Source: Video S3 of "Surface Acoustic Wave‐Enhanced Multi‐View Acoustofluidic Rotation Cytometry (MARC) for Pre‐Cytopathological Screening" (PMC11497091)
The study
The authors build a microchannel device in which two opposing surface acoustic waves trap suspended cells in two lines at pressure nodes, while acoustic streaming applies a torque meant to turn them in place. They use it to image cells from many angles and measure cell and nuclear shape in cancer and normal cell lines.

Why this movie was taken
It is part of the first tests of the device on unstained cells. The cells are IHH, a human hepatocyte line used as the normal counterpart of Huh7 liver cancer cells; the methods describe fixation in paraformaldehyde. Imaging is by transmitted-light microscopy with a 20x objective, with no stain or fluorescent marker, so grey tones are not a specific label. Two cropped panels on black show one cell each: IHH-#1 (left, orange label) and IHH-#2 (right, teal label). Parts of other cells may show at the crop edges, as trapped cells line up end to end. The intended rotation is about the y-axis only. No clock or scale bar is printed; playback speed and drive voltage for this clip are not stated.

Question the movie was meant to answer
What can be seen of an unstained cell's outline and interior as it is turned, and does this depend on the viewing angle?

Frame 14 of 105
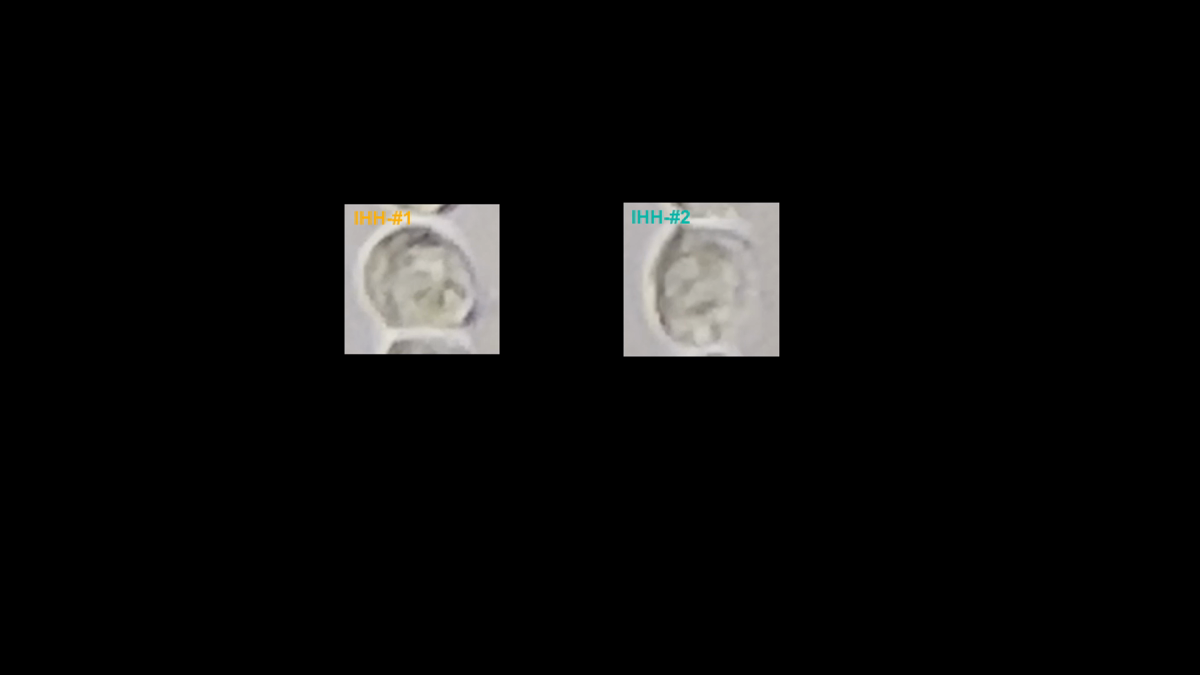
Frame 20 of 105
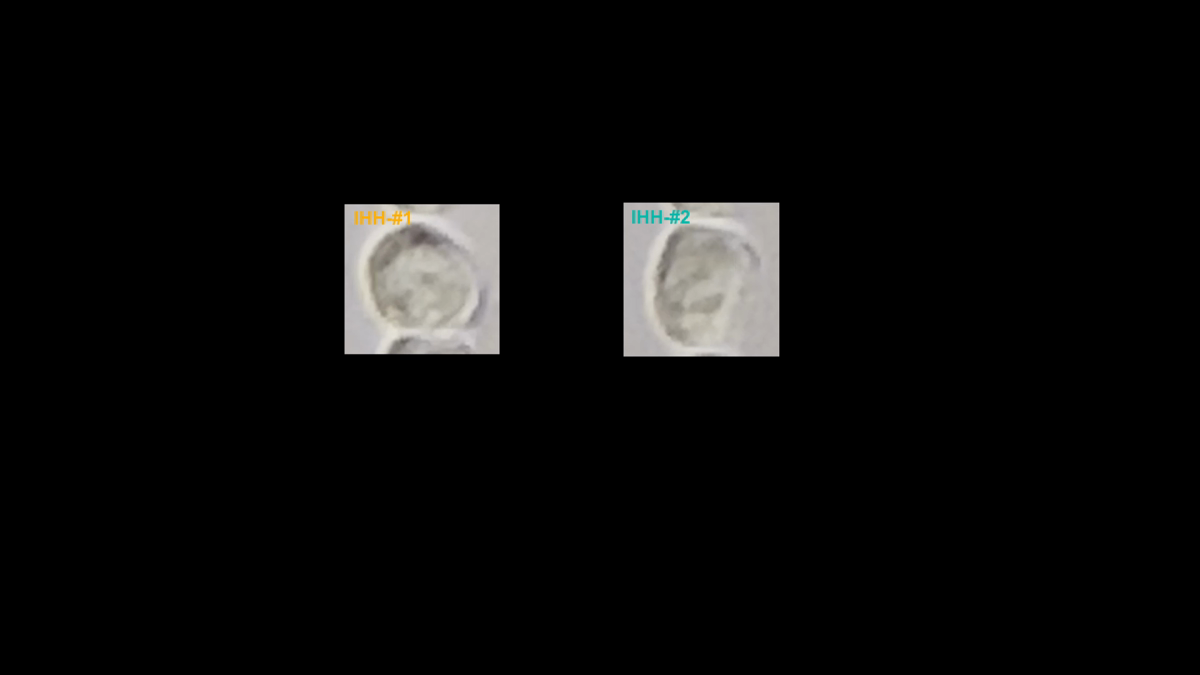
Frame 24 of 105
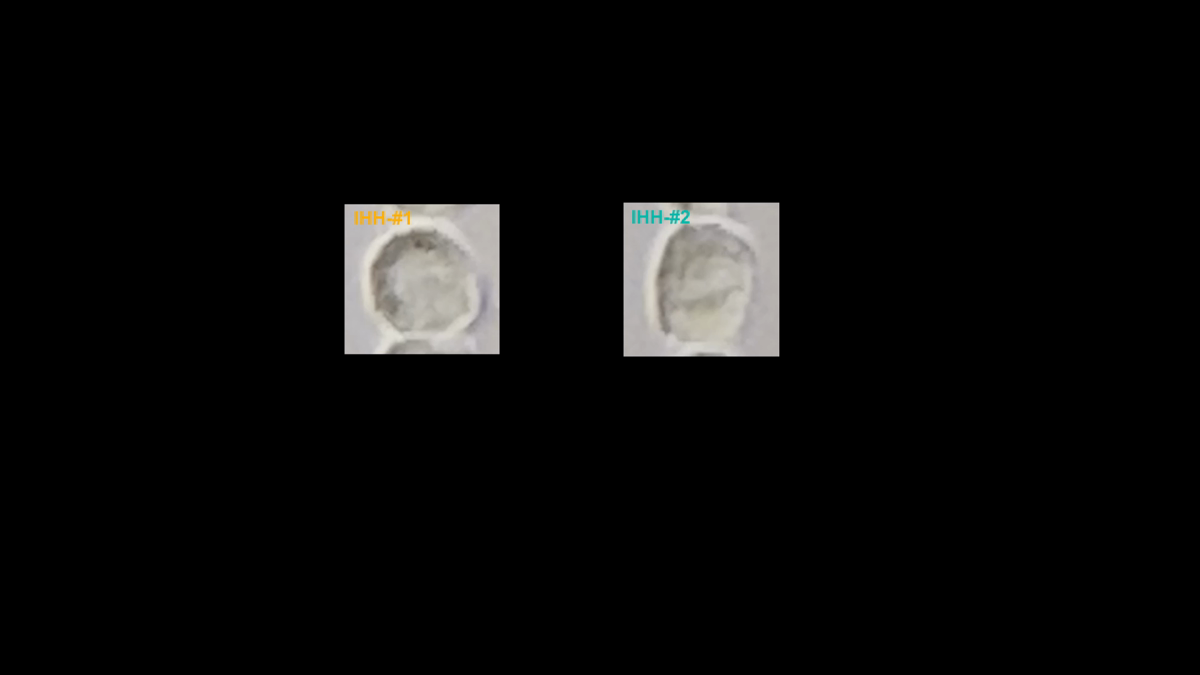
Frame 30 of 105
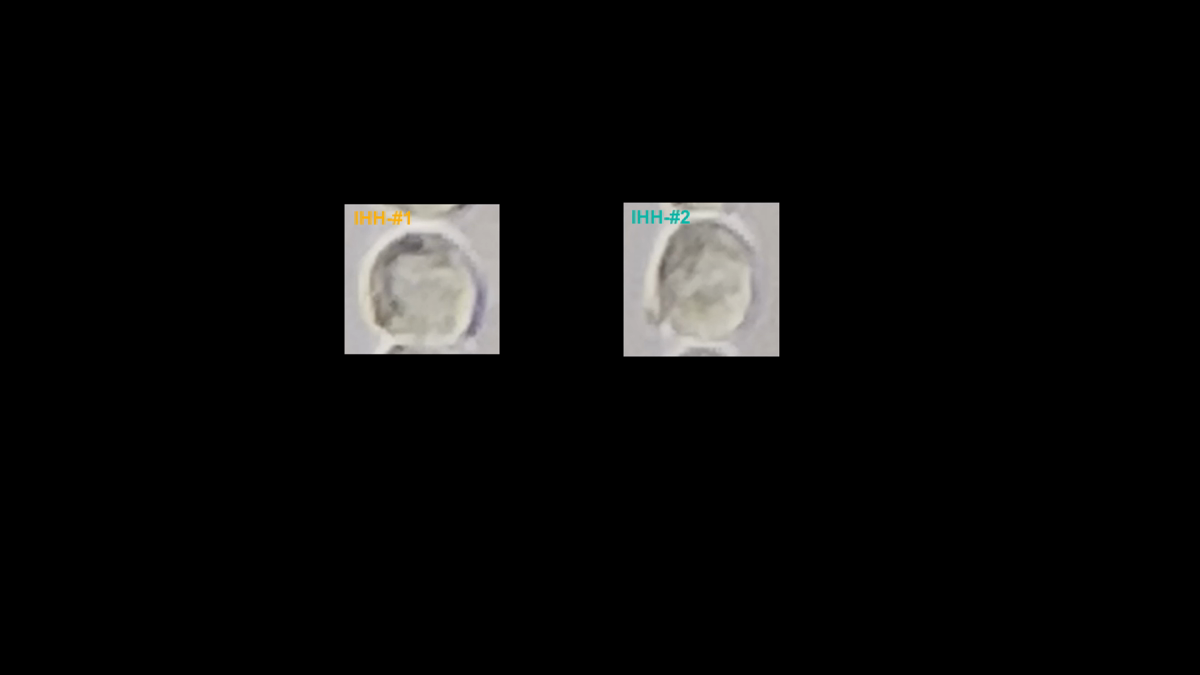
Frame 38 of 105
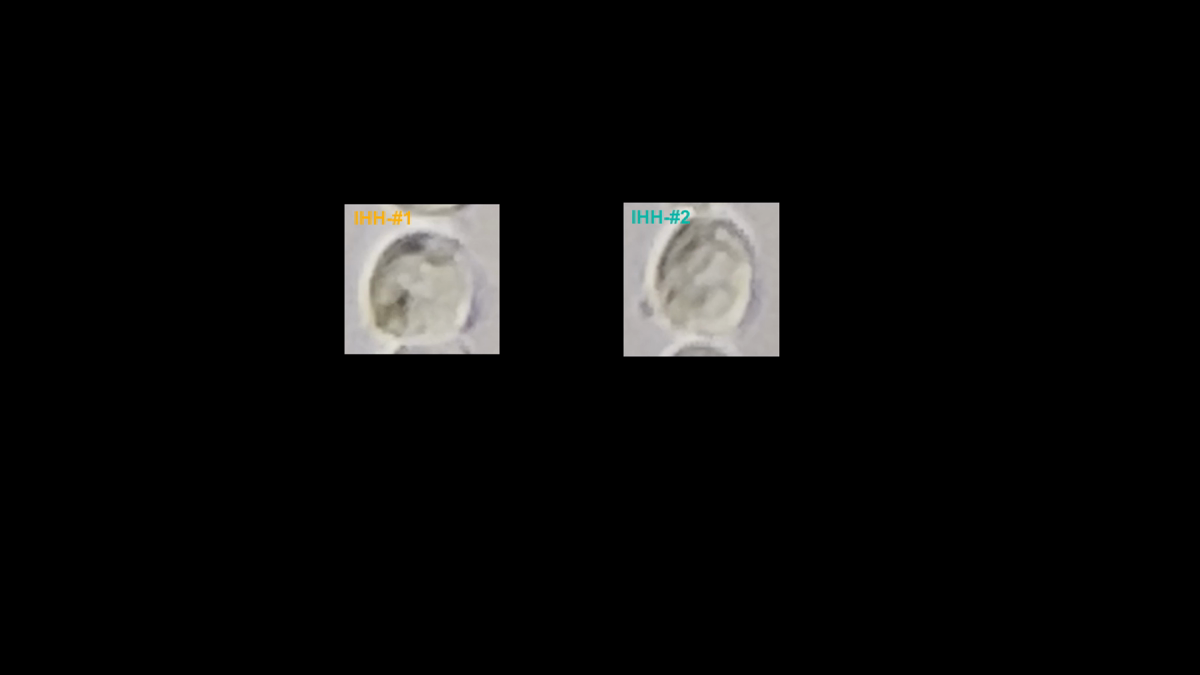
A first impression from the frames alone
A pale, weakly refracting peripheral layer appears on opposite flanks about half a turn apart, suggesting a broad clear blister or lobe fixed to one side of the cell. Near frames 57-66 a thin outer contour on one flank is separated from a C-shaped inner boundary by a pale strip. Near frames 12-21 the opposite flank is pale, with a faint thin contour outside the darker body, and this recurs at frames 99-105. The roughly 45-frame offset is about half of the 89-frame turn, so one body-fixed structure would have to swap sides as seen. The notes treat these as separate lobes or double contours. Known from other work: detached cells can carry large organelle-poor blebs, and aldehyde fixation can itself raise blebs or membrane vesicles. Inference: this is one large clear bleb or blister. If it is a fixation product, outline measurements would include it as cell area. An organelle-free cytoplasmic sector, or clear cytoplasm outside a nucleus bounded by the C-shaped edge, remains possible.

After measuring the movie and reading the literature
Clear cell rim likely marks an off-centre nucleus
In one turning unstained liver cell, a strip between the outer edge and a curved inner edge shows clearly on one side and only faintly on the other half a turn later; the authors already mark that inner edge as the nucleus, so cytoplasm beside an off-centre nucleus fits better than a blister, though no DNA stain tests it.

The claim is that one unstained, fixed hepatocyte, IHH-#2, carries a broad clear blister that swaps sides as it turns. The deciding test, a DNA or membrane stain, cannot be run on this movie, and the strip could be measured on the left flank only.

The left strip is seen in one pass of one cell. Between frames 52 and 69 a thin outer edge is separated from a C-shaped inner edge; the double-edge score averages 24.7 grey levels there and 6.9 elsewhere. It is absent at frame 85, though the row finder also fires in 9 of 16 rows at frame 40. Its grey level is close to the cell interior's, so 'clear' goes too far.

The right-side view is weak: one pass, plus the start of a second. Only a thin upper arc can be seen. Edge contrast falls to less than half of its value at frames 38-50 in three of four row bands, but not in the top band, and IHH-#1's right rim varies too. The outer edge is not further out. Frames 13 and 15 do best match frames 102 and 104, lag 89; frames 1-10 do not. By eye the left and right episodes lie about half a turn apart and follow the small body by about 20 frames on both sides. One body-fixed structure is the simplest reading, not a proven one.

What is it? The paper marks the inner edge as the nucleus outline and draws IHH-#2 as an off-centre body with a one-sided shell. IHH-#1 shows a similar left double edge in 2 of 2 passes. An off-centre nucleus beside a crescent of cytoplasm explains this at about 60%. Against it, the authors score the outline invisible in the panels that resemble the right-flank view. The nucleus label, theirs included, is unstained inference.

Unrelated effects on the two flanks are about 18% likely. A bleb, about 15%, is possible: cells were fixed in 4% paraformaldehyde, and formaldehyde mixtures raise blebs, by a different recipe. The missing bulge, ordinary grey level and similar neighbour speak against it.

The plotted IHH-#2 area is high at 0.60 and 1.20 s. A lobe would count in that area, but any elongated cell gives two highs per turn. The other movies show Huh7 only and cannot test the claim. Left as new is only the unproven half-turn link in one cell.

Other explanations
(1) Two unrelated effects, a true strip on the left and mere loss of edge contrast on the right: about 18%. FOR: one-sided shading (left rim 65-90 grey levels, right 20-37, rows 45-100); no outward right edge; right-rim contrast also varies in IHH-#1. AGAINST: the right view repeats one turn later (0.51), at close to half a turn from the left.
(2) One broad clear bleb, native or raised by fixation: about 15%. FOR: thin outer contour; cells fixed 15 min in 4% paraformaldehyde; formaldehyde can raise micrometre-scale blebs. AGAINST: strip no paler than the interior; no bulge measured on the right; similar strip in IHH-#1; the recipe read used 25 mM paraformaldehyde plus dithiothreitol, 1 h at 37 °C. Bleb origin is untested here.
(3) Focus or compression artefact alone: about 7%. FOR: inter-frame difference peaks every fourth frame; rows 85-100 and 105-120 lose contrast at several angles. AGAINST: the left strip lasts about 18 frames and is absent at frame 85.

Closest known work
PMC11497091 (source, opened) is nearest: same movie, same inner edge, called the nucleus outline. Left as new: only the link between the left strip and a weak opposite-flank view half a turn away, in one cell, unproven.
PMC11364901 (opened, passages): contactless acoustic rotation to reconstruct nucleus and membrane of unstained cells in 3D, with a note that over-long fixation roughens the surface; other cell types, no one-sided lobe in the passages read.
PMC7177368 (opened, passages): paraformaldehyde plus dithiothreitol raises 3-20 µm membrane blebs on CHO cells; makes the bleb rival possible, but a different protocol, culture-flask cells, labelled membranes.
PMC5680215 (not opened, listing only): giant plasma membrane vesicles from blebs; background.
PMC4328143 (not opened, listing only): stable-bleb living zebrafish cells; background.

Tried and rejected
First two frame views used a wrong crop and were discarded. Unregistered correlation gave no IHH-#2 period; registered matching recovered lag 89 for frames 13 and 15 but not 1, 4, 7 or 10, while the same method finds IHH-#1's 70-frame turn at 0.75. An outward right-side bulge was looked for and not found. The strip finder was not validated on the right flank and fires in some rows at frames 15, 40 and 90. Panel-to-frame matching with Fig. 3c, and all episode timing, was by eye. Searches on off-centre nuclei in detached cells and nuclear refractive index gave nothing close.

